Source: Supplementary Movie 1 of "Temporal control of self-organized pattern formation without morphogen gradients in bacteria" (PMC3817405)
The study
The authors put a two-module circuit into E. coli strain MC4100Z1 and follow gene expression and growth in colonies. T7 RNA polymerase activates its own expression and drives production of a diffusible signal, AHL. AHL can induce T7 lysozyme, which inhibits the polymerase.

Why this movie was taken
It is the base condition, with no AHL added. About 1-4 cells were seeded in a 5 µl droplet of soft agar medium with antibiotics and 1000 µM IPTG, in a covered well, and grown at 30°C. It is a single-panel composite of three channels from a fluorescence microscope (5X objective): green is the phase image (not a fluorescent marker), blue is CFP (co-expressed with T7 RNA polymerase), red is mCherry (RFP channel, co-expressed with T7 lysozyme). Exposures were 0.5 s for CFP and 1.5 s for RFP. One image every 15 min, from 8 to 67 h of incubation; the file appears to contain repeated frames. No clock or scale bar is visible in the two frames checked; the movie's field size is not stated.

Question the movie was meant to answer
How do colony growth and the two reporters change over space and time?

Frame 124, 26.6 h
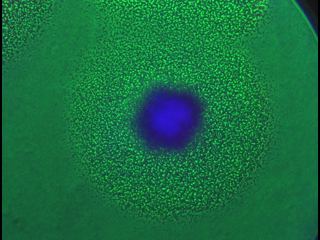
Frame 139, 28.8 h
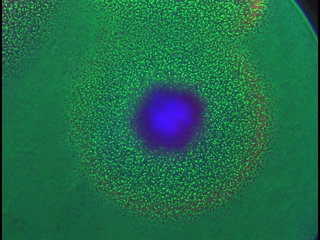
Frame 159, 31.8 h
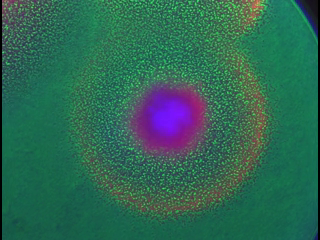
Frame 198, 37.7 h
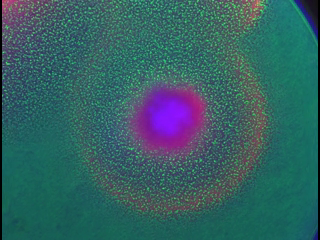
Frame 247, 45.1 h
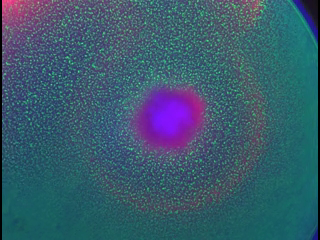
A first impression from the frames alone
The mCherry margin follows the shared outline of two merged colonies instead of closing around each core. Seen: when mCherry appears at about 26.5-28 h, it traces the border with open gel, runs up to the notch and continues on the upper neighbour's edge. No comparable band crosses the seam where the two halos merged at about 20 h. Background knowledge: core-ring patterns are the circuit's intended output, so a ring alone is expected. Inference: a timer or radius-based readout private to each colony would also mark the seam, so ring position seems to be set by contact with uncolonised gel (nutrients, oxygen, density or growth state). The merger happened before mCherry onset, so the pattern was drawn on an already shared territory.

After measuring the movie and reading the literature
Merged bacterial colonies light up only outside
In one filmed pair of engineered bacterial colonies that had grown together before their red reporter switched on, the bright red ring formed along the shared outer edge and not along the line where they met.

The tests that would fix the mechanism, founders at set spacings, merger after onset and an oxygen-independent reporter, do not exist in this paper's movies. What follows is one measured seam plus one still.

The filmed colony has a second colony just above it, mostly out of frame, and a third at the upper left. The two halos first touched at about 19 h and the gap filled to halo-like texture by about 24-25 h. The red reporter of T7 lysozyme expression rose at the margin at about 27.4 h, so it was drawn on a shared outline.

The first reader's observation holds. At frame 159 all seven open sectors carry a red band, standing 15 to 58 grey levels above their surroundings; the one seam sector stands at 1. The band continues on the neighbour's own outer edge beyond the right-hand notch. Phase texture in the seam is similar to that of the open margins, so missing cells are unlikely. Movie S2 agrees but is the same recording.

The interpretation needs two corrections. First, the result does not argue against a timer. The authors propose a shared timer, AHL, combined with expression capacity that is high only at the colony edge. That rule predicts no band at a seam that has become interior; only a private timer or radius readout is disfavoured. Second, touching open gel is not sufficient. The left margin has similar texture but is nearly threefold dimmer than the right, and in absolute red no brighter than the seam. Seam and left margin differ in shape, plateau against weak band. Distance from open gel predicts red imperfectly, and less well at frame 159. The authors attribute ring unevenness to neighbours; the droplet border is an unexcluded alternative.

The paper already contains the essentials. Fig S4, bottom right, shows another merged pair with red only on the outer outline. Fig S7 shows edge-restricted expression from a simple promoter, although one neighbour there still looks orange where it adjoins the larger colony, a possible exception I did not measure. Fig 1B crops most of the neighbour away and Methods avoid sectors affected by other colonies. I found no comment on the seam, but did not open Figs 2, 3, S9 or S14. Whether the cue is growth, nutrient or oxygen was disputed in review and stays open.

The nearest paper opened is the source itself; the 2016 follow-up was unavailable. The finding is real in this pair, and an expected consequence of a published rule already visible in a published figure.

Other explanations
(a) Oxygen-limited mCherry maturation. For: reviewer 1 raised it and the reporter cannot separate it from expression. Against: reviewer 3 thought oxygen diffuses too fast at this scale; knockouts show diffuse halo red, but at 10 s exposure against 1.5 s and mostly at 36-48 h, so this is weak evidence. Not testable here. About 20% as main cause.
(b) Position relative to the droplet border instead of neighbours. For: in most Fig S4 panels the bright arc faces the border, and sole-colony rings in Fig S15 look brighter near it (by eye). Against: bands remain on both flanks of the notch while the seam has none. Could explain the left-right asymmetry (about 40%); under 10% for the seam.
(c) Fewer or out-of-focus cells at the seam. Against: equal phase texture, a rough proxy. About 5%.
(d) A timer or radius readout private to each colony. Predicts a seam band; prominence was about 1. Under 5%. A shared AHL timer is NOT excluded; it is the authors' model.
(e) Display scaling or compression. Against: same in Movie S2. About 1%.
These are not all exclusive: (a) is one version of an edge-dependent cue.

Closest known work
Nearest opened: PMC3817405 (the source): same circuit, edge rule and a depicted merged pair. What is left as new is only the measurement of the seam and of the directional gradient in this one recording.
PMC8009408 (opened, passages): model of the same circuit with high capacity near the colony edge, radially symmetric colonies; no merger in the passages returned.
PMC7509427 (opened, passages): modelled rings set by distance from the colony edge through growth rate; no merger in the passages returned.
PMC4841918 (Cao 2016, same circuit): tried, not in the open collection; may hold multi-colony data, unchecked.
Abstracts only: PMC2882925 (neighbouring Serratia colonies alter each other's patterning); PMC10978900 (E. coli colonies inhibit each other at boundaries; here halos merge); PMC9583124 (patterns depend on initial configuration).

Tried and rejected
Fewer cells at the seam: not supported by phase texture, mean or SD. Distance to open gel versus radius as predictors (halo pixels, radius >50, x>100): Spearman -0.68 versus 0.58 at frame 139, only -0.39 versus 0.28 at frame 159; collinear and autocorrelated, so not used as proof. First Movie S2 measurement used a wrong centre because a black bar entered the mask; discarded and redone. Neighbour versus droplet-border cause of the asymmetry could not be separated. Late seam red is contaminated by the glow spreading from the upper-left colony.

